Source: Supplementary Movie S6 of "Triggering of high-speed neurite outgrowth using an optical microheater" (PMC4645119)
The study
The authors focus a 1,455-nm infrared laser, which water absorbs strongly, through a microscope objective to warm a small spot near cultured rat hippocampal neurons, and test how local heating affects their neurites.

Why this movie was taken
It is the high-power case (18 mW) in a comparison of different temperature gradients; a companion movie uses 9 mW. Neurons from 18–19-day rat embryos, probably about 1 day in culture (age not stated for this movie), are seen in bright field, with no fluorescent marker and no drug mentioned. The uneven background was subtracted. Single panel. The starting temperature is 36 °C. Yellow circles, not present in the first and last frames, are isotherms marking rises of 4, 5, 6, 7, 8 and 9 °C; the temperature rise is larger closer to the heat source. The printed clock runs from -60 s to 121 s, about 1 s per frame; heating lasts 60 s, taken to be 0 to 60 s on this clock. Scale bar 20 µm.

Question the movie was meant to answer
What do the neurites of cells at different distances from the heat source do before, during and after heating, and does it differ between cells or between sides of one cell?

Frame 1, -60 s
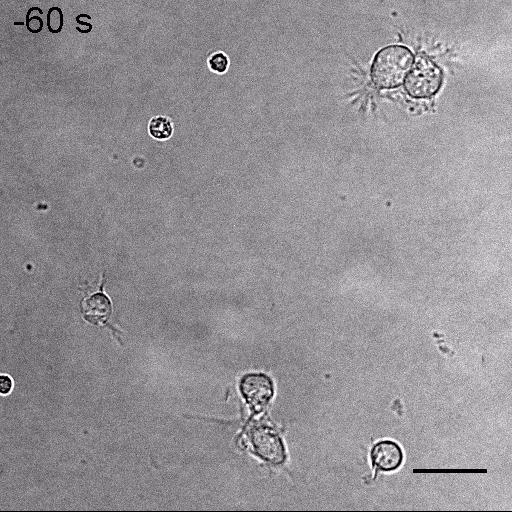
These are young rat hippocampal neurons, dissociated from embryonic brain and re-extending processes on a flat substrate. In such neurons, actin polymerization pushes out filopodia and lamellipodia, myosin-driven flow pulls the actin back, and microtubules advance to turn some protrusions into neurites. Each of these steps depends on temperature: in other work, warming speeds motors and favours microtubule assembly, while excess heat can disturb membranes and calcium handling. The experiment asks whether a steep local gradient, starting from 36 °C, makes neurites grow, retract or stay put, and whether the sides of a cell nearer the heat respond differently.

At 60 s before heating, the cells are at baseline and early in development. The touching pair of somata carries fans of fine radial protrusions, probably actin-rich, on several sides. A lone neuron has short processes from opposite ends of its soma, while the other pair, joined by a narrow neck, sends out one longer, thin process. The rounded neuron near the scale bar has only a stub. The small, dense, bright-rimmed bodies are probably dead cells and would not be expected to respond. The substrate between the neurons is largely bare, leaving room for growth. One frame cannot show whether any process is already extending.

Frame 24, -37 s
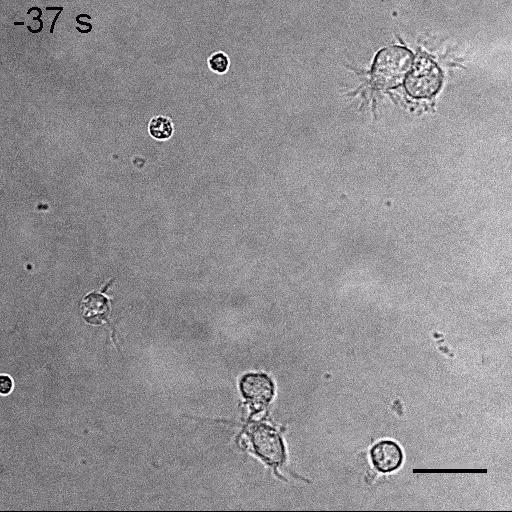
Before any heating, the young neurons are already remodelling their edges quickly, so growth and withdrawal happen side by side at 36 °C. The lower neuron of the necked pair extends a thin process from its free end, several micrometres farther out than at -60 s. That speed suits actin-driven filopodial extension better than steady microtubule-based neurite growth, though a process settling into focus could add to the apparent length. Its partner becomes rounder as its taper into the neck shortens, and a small thin protrusion beside it is lost, probably through local actomyosin contraction.

The lone neuron gathers its short upper protrusions into one slanted spike and swings its opposite process, with little net lengthening. The touching pair reshuffles its filopodial fans, while the longer thin process of the necked pair stays in place. These cells therefore explore in several directions without a shared bias, and any heat response must exceed this spontaneous motion.

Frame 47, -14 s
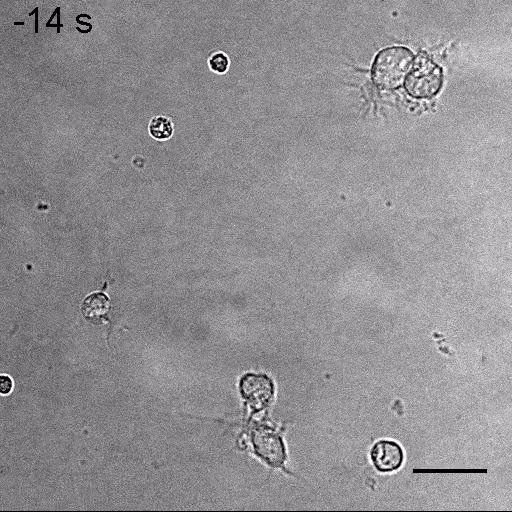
Still unheated, the young neurons are pulling back some of the protrusions they sent out earlier, as expected when actin assembly at the tips and retrograde flow shift in balance. The lower neuron of the necked pair withdraws its free-end process by roughly 4–5 µm and its fork simplifies to one short spike. So quick a reversal supports the filopodial reading: the earlier extension was probably not yet stabilised by microtubules or firm adhesion.

The lone neuron swings its upper spike back and forth, then shortens it. Its opposite process bends, fades and reappears as a thin strand, so part of that change may be movement out of focus. Such pivoting suggests weak attachment beyond the base. The touching pair keeps its fans, thinned in places, while the necked pair's longest process holds its position and is probably better anchored. Withdrawal of a few micrometres within 20 s is therefore normal here, and alone would not demonstrate a heat effect.

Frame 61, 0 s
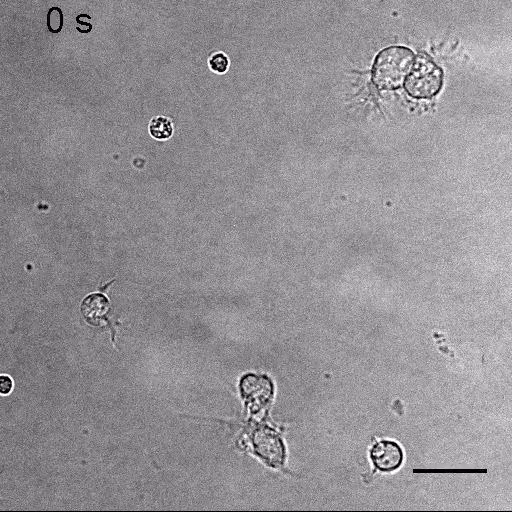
The neurons reach the start of heating still exploring in several directions, with growth and withdrawal roughly balanced. The lone neuron rebuilds both ends. Its upper spike lengthens by a few micrometres, splits into two prongs, then gathers into one slanted process, while its opposite process loses most of its side strand and becomes a single, better-defined taper. Actin bundling probably drives this, with filopodia merging or side branches being pulled back, though tips moving into focus may add to it.

The lower neuron of the necked pair extends its free-end process again and withdraws it within about 10 s, so that tip remains unstabilised. The rounded neuron near the scale bar, earlier just a stub, now shows a thin link to the tuft beside it and a small bump on its flank, so it too is active. The touching pair respreads its fans, and the long process stays anchored. No isotherms are drawn yet, so I would treat all of this as baseline.

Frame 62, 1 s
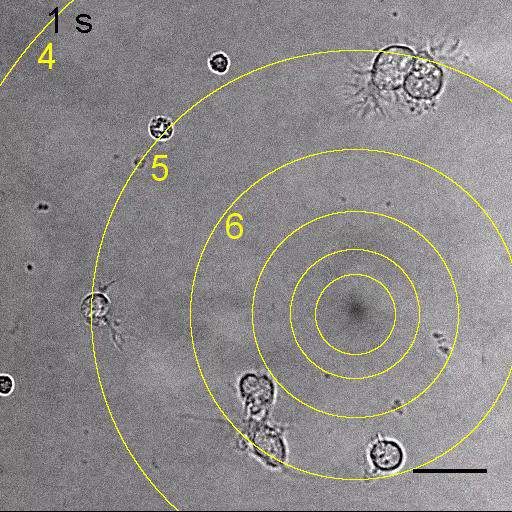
Heating has begun, and the living neurons now sit at roughly 41–42.5 °C, well above their 36 °C baseline. The source falls on bare substrate, where a dark spot probably reflects warmed water bending light, so no cell experiences the peak. The lone neuron and the touching pair straddle the +5 °C isotherm; the rounded neuron and the necked pair lie near or just inside +6 °C. From the isotherm spacing, a soma spans only about 0.3–0.6 °C, so the cells are warmed almost as a whole. Heat diffuses this far through water in well under a second.

The neurons keep their positions and soma outlines. The lone neuron's lower process looks splayed, the touching pair's fan on the side toward the lone neuron looks clearer, and the rounded neuron's tuft fades. These changes appear together with altered contrast in inert debris, so a focus shift is the likelier cause; I would not call them growth or withdrawal yet.

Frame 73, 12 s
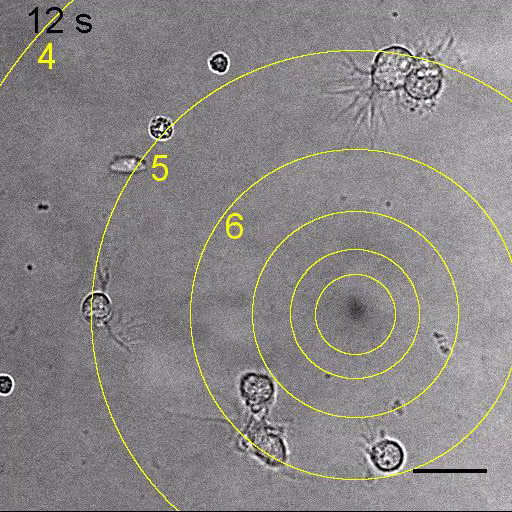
Within the first 12 s of heating, all the neurons shift toward outgrowth. The touching pair lengthens its fan on the side toward the lone neuron and the heat, with tips advancing roughly 5–8 µm. Filopodia near the right soma, also facing the heat, change little, so the response does not simply map onto the gradient.

The lone neuron spreads its lower process into a wider spray reaching toward the heat, while its upper prongs lengthen and regather upright. The rounded neuron, which had only a stub, sprouts several filopodia on its heat-facing flank by about 8 s, the longest reaching some 6 µm by 12 s. The warmer necked pair responds more modestly: its long process gains a few micrometres and a new faint filament leaves the lower soma on the side away from the heat. Warming probably speeds actin assembly and perhaps microtubule advance, though sliding or unfolding of existing protrusions may contribute.

A loose, tumbling body drifts toward the source at about 10 µm/s, suggesting convection or another current that could also bend weakly attached tips. My earlier focus-shift explanation now looks too cautious for the fan and lower process, because both kept advancing.

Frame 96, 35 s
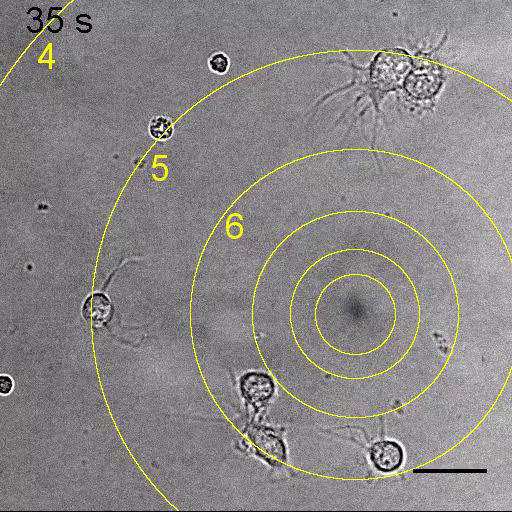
Heating now drives strong outgrowth in every neuron, beyond the few-micrometre excursions at baseline. One process on the touching pair's heat-facing side crosses the +6 °C isotherm between about 16 and 20 s, ends roughly 10 µm farther out than at 12 s, then roughly holds. A neighbour on the same soma first runs sideways, gaining about 5 µm, then bends heatward. The lone neuron's upper process roughly doubles to about 14–16 µm, and both its ends curve toward the source. The rounded neuron's filopodia reach about 9–10 µm by 20 s and two strands reach 15–17 µm by 35 s, while a third, shorter one points nearly at the source.

Many tips advance at roughly 0.5–0.7 µm/s. Warming-accelerated actin and microtubule assembly, and motor-driven microtubule sliding, may all contribute. Another loose clump drifts toward the source at about 5 µm/s, so flow could bend tips inward. Flow alone does not explain the rounded neuron, whose longest strands run toward the necked pair.

That warmer pair also grows: its upper neuron sends out a filament of about 10 µm, obliquely away from the source, and its lower neuron extends faint filaments on its far side. They stay thinner than elsewhere, and the touching pair's right soma keeps its heat-facing filopodia short, so temperature alone does not set the response.

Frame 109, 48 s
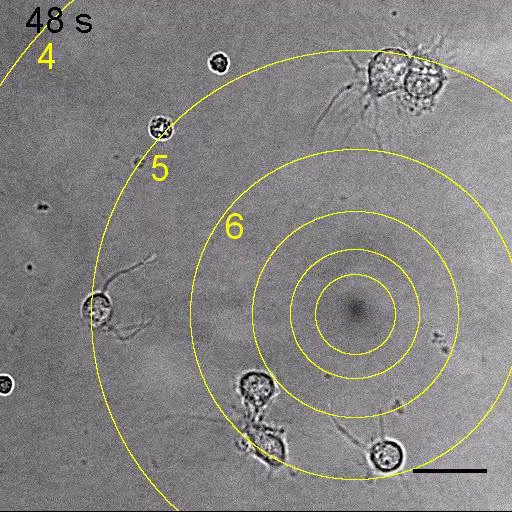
The heated neurons now consolidate: several early filopodia disappear or merge while a few processes persist and lengthen. The touching pair's first responder holds until about 43 s, then its visible part shortens by roughly 4–5 µm to near the +6 °C isotherm within about 2 s, even though heating continues. Its neighbour on the same soma straightens, swings heatward and gains a few micrometres. Beads near the bases of these processes are probably local swellings or gathered actin and membrane.

The lone neuron's upper process advances a few micrometres to a broader tip, perhaps a young growth cone, while its lower spray forms two clearer branches. The rounded neuron gathers two strands within about 4 s into one straighter, thicker process, probably through filament bundling and tension. That process lies about 40° off the direction of the source; the separate third strand points more nearly at it, and a new thin filament begins to leave the opposite side, away from the heat.

This spread of directions on one cell argues against simple drag by the inward flow, and withdrawal beside elongation on the touching pair implies process-specific cytoskeletal control. The necked pair keeps its long process, whose outer end starts to curl away from the source.

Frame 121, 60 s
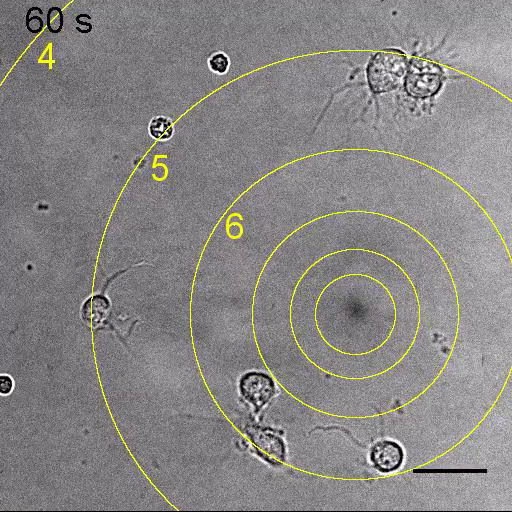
At the end of heating, the neurons no longer simply lengthen: growth, withdrawal and bending occur together, even on the same cell. The touching pair's first responder kinks near its base but can still be followed to about 20 µm at 59 s, becoming faint at 60 s. Its neighbour keeps most of its length, while a sideways process on the same soma collapses into a dense bead near the cell. The right soma keeps beaded, short heat-facing filopodia.

The rounded neuron swings its process toward the necked pair within about 4 s, then curves it and lengthens it by a few micrometres, so this tip is not simply following heat. On its opposite side the thin filament reaches about 9 µm directly away from the source. The lone neuron's upper process bends heatward and reaches about 25 µm at 57–58 s, before its outer part becomes faint; its lower branch first reaches out, then folds back toward the soma within about 2 s.

Kinking and folding suggest motor-driven sliding or slack between poorly adherent stretches, though flow could contribute. The necked pair's long process is also still growing: its curled outer end adds several micrometres, away from the heat.

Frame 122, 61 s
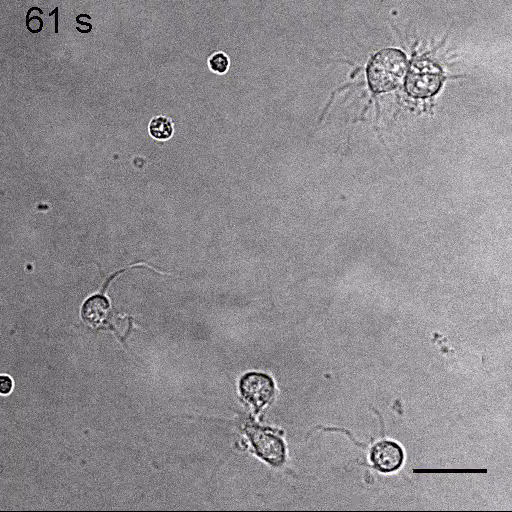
The gradient has just been switched off, and the neurons keep the longer processes they built during heating. The dark spot of warmed water is gone, and heat should leave cells this small in well under a second, so they are probably already close to 36 °C. Slower motors and altered microtubule and actin turnover would take seconds or longer to reshape a neurite.

The lone neuron's upper process shows about 5 µm farther out than at 60 s, still curved toward the former source. Inert debris changes contrast in the same second, so refocusing probably reveals a faint tip rather than growth. Its persisting curve argues modestly against simple drag, since a flexible process held by flow should start relaxing once flow stops.

The rounded neuron keeps its wavy process, and its upright second strand is now bent at the tip. The touching pair keeps its heat-facing processes; the first responder's outer part is hard to follow.

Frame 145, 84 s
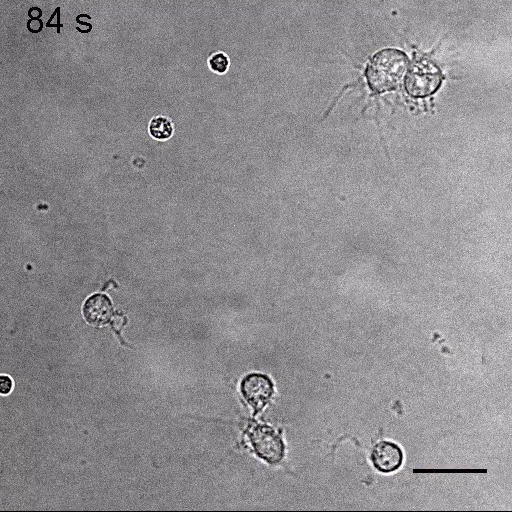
Without the heat, the neurons lose much of their heated outgrowth, but each process behaves differently. The lone neuron withdraws its upper process from about 20 µm to under 10 µm by 72 s, fastest at first (over 1 µm/s), then slowly to a short hook. Its thickened tip during withdrawal suggests gathered membrane and cytoskeleton, like a retraction bulb. Cooling probably removes support for microtubule assembly and sliding, letting actomyosin pulling and elastic tension win. Its lower branches, closed into a loop, keep most of their reach.

The rounded neuron draws its second strand back to a short stub by about 72 s and loses its far-side filament; its longer process holds until about 80 s, then arches, with a faint outer strand still in place. The touching pair keeps its longest heat-facing process, slightly shorter, and its first responder can again be followed to about 20 µm from 63 s, so it had mostly gone out of focus. The necked pair loses the curled outer end added during heating within about 7 s but keeps the original long process; that one is probably better anchored.

The lone neuron's early withdrawal undercuts my 61 s use of persisting curvature against drag. Still, loss of flow alone should straighten a process rather than shorten it this much.

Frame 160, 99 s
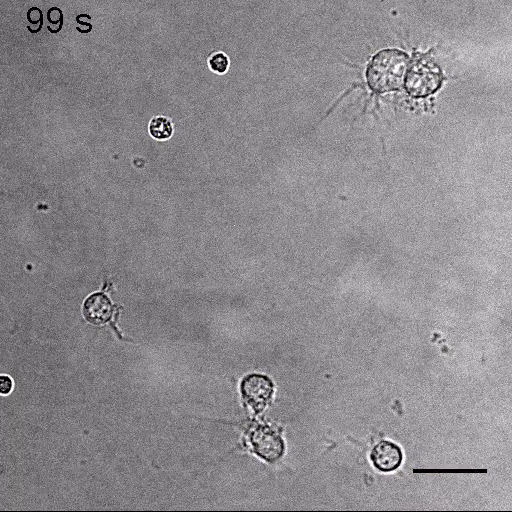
The neurons have moved from rapid withdrawal to slower, selective trimming, so loss of the heated outgrowth is incomplete almost 40 s after heating. The lone neuron draws its hooked upper process into a short forked stub, while its lower loop collapses and one straighter, thicker branch stays, ending only about 2 µm nearer the soma. Bundling of the remaining filaments and actomyosin tension would explain this clean-up.

The touching pair keeps its longest heat-facing strands. Its first responder can be followed around 89–94 s to a tip nearly 20 µm out, then shows only its outer stretch, so it has outlasted the heat by more than 30 s.

The rounded neuron likewise loses sight of its process's middle while the outer piece stays put, suggesting a strand lifted off the substrate. The necked pair's long process persists, and a thin filament that its lower neuron extended away from the heat is still present. Attachment or microtubule content may decide which processes survive.

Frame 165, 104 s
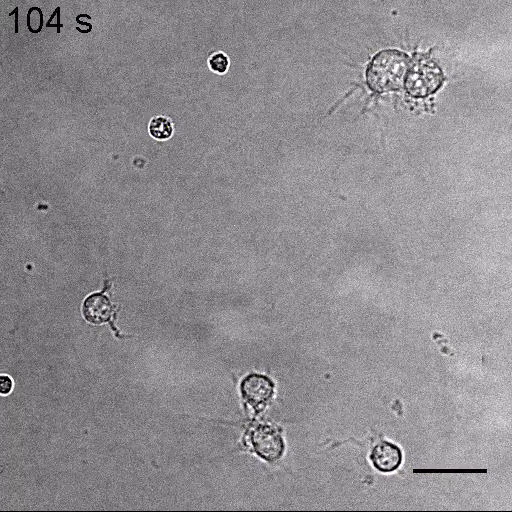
The neurons are now changing slowly, about 44 s after heating, and most of their surviving processes hold their reach. The rounded neuron's process can again be followed as a thin, wavy strand from the soma to its outer piece, which has barely moved. This supports the idea that its middle had only lifted out of focus, and its waviness suggests a slack strand held at a few points rather than a taut neurite.

The lone neuron trims further. Its upper fork narrows to a slim hook, and its lower branch kinks midway so that the outer part turns sideways. Actomyosin shortening of a shaft whose tip still adheres could buckle it like this. With the gradient gone, the turn toward the former heated side cannot be steering by heat.

The touching pair's longest heat-facing strands look at most 1–2 µm shorter, close to the uncertainty in their faint tips. The necked pair keeps its long process, which, unlike the lone neuron's upper process, has outlasted both heating and cooling.

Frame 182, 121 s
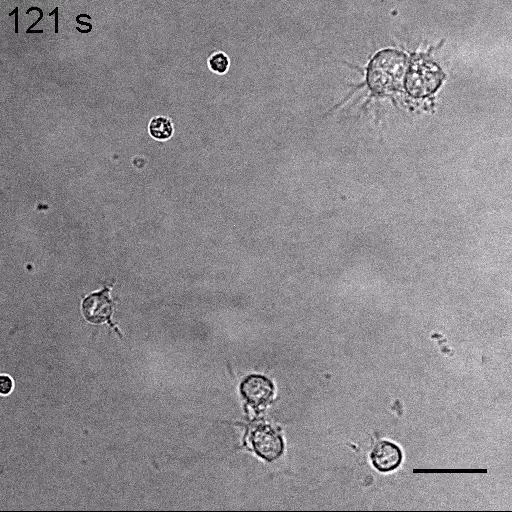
The rounded neuron now withdraws the process it grew during heating. Its tip draws in from about 13 µm to 6 µm from the soma by 115 s, then slows, leaving a dense bead on a short stalk. The outer piece I thought was anchored has therefore let go; lost adhesion followed by actomyosin pulling and elastic recoil probably explains the fast-then-slow course, with membrane and cytoskeleton gathering at the tip. This repeats, about 40 s later, what the lone neuron's upper process did.

The lone neuron shortens its upper hook to a stub and straightens its lower branch, as if the buckled tip had released. The touching pair keeps a heat-facing fan, but its longest strand has drawn in gradually to about half its reach at 48 s and the first responder's outer stretch is lost from about 109 s; filopodia on its far side lengthen, so exploration is undirected again. The necked pair's long process, faint in any single frame, still reaches close to where it ended before heating, having lost only its heated addition. Overall, heated outgrowth was largely reversible, with the time of loss set process by process.

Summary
Young hippocampal neurons explore with fine processes whose reach depends on cytoskeletal assembly, motor forces, actomyosin tension and adhesion, all temperature-sensitive in other work. From -60 to 0 s, at 36 °C, they extend and withdraw processes by a few micrometres without shared direction. During heating (1–60 s), somata sit roughly 5–6.5 °C warmer. By 12 s the touching pair, lone neuron and rounded neuron all lengthen processes, and the necked pair adds a little. By 48 s several processes reach about 12–23 µm, while some withdraw or merge. By 60 s growth, bending, folding and shortening coexist. After heating, the lone neuron withdraws its upper process by 72 s, leaving a short hook; the rounded neuron withdraws its longest by 115 s; the touching pair's longest strand shrinks gradually to about half by 121 s. Warming therefore probably tips the balance toward extension, and cooling returns it toward tension and retraction, process by process.

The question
Largely answered for this field. Neurites fluctuate before heating, lengthen in every cell during it, and lose most of that gain afterwards. Cells differ in amount more than in onset: the lone, touching and rounded neurons, at about +5 to +6 °C, make long processes within tens of seconds; the necked pair, the warmest on average, makes thinner ones and gains only several micrometres on its long process. Sides differ too: the lone and rounded neurons and the touching pair gain mostly on heat-facing flanks, while the touching pair's far side changes little. The bias is not absolute: the rounded neuron sends one filament directly away, and the necked pair grows sideways and away. In the companion 9 mW movie, the neuron closest to the source (about +3 to +4 °C) clearly lengthens heat-facing processes while farther ones change little, so the size of the rise seems to matter. In another companion movie, flow alone left a cell's processes short, whereas heating the same cell lengthened them, partly away from the source; flow is therefore unlikely to be the main cause. Few cells and focus changes still limit any claim of true guidance. A review by the same group describes attraction of these neurites toward such a heat source (PMC8921355).

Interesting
1. The necked pair, among the warmest cells, does respond, but with thin processes directed sideways or away, and its long process gains a curled end lost within about 7 s of cooling. Contact, maturity, adhesion or a narrow effective temperature range could explain the weaker response. Confidence is good for the growth, low for the cause. Heating many isolated and paired cells to matched temperatures, with microtubule and adhesion markers, would test it.

2. Many processes advance at about 0.5–0.7 µm/s within seconds. Kinesin-1 sliding of microtubules drives early outgrowth in fly neurons (PMC4739764), and brief heating speeds microtubule gliding over kinesin in vitro (PMC8921355). In a companion movie with cytochalasin D, thin tubulin-containing processes still extend during heating, at higher power, so actin assembly is probably not the only engine. Confidence is moderate; refocusing and unfolding add error here. Tubulin imaging with motor or polymerization inhibitors on matched cells would separate these.

3. The lone and rounded neurons withdraw similarly after cooling, fast then slow with a thickened or beaded tip, but about 40 s apart. Adhesion release may set the timing, with actomyosin and elastic recoil doing the pulling. I am fairly sure of the pattern, unsure of the mechanism. Myosin inhibition, graded adhesive substrates and adhesion imaging would test it.

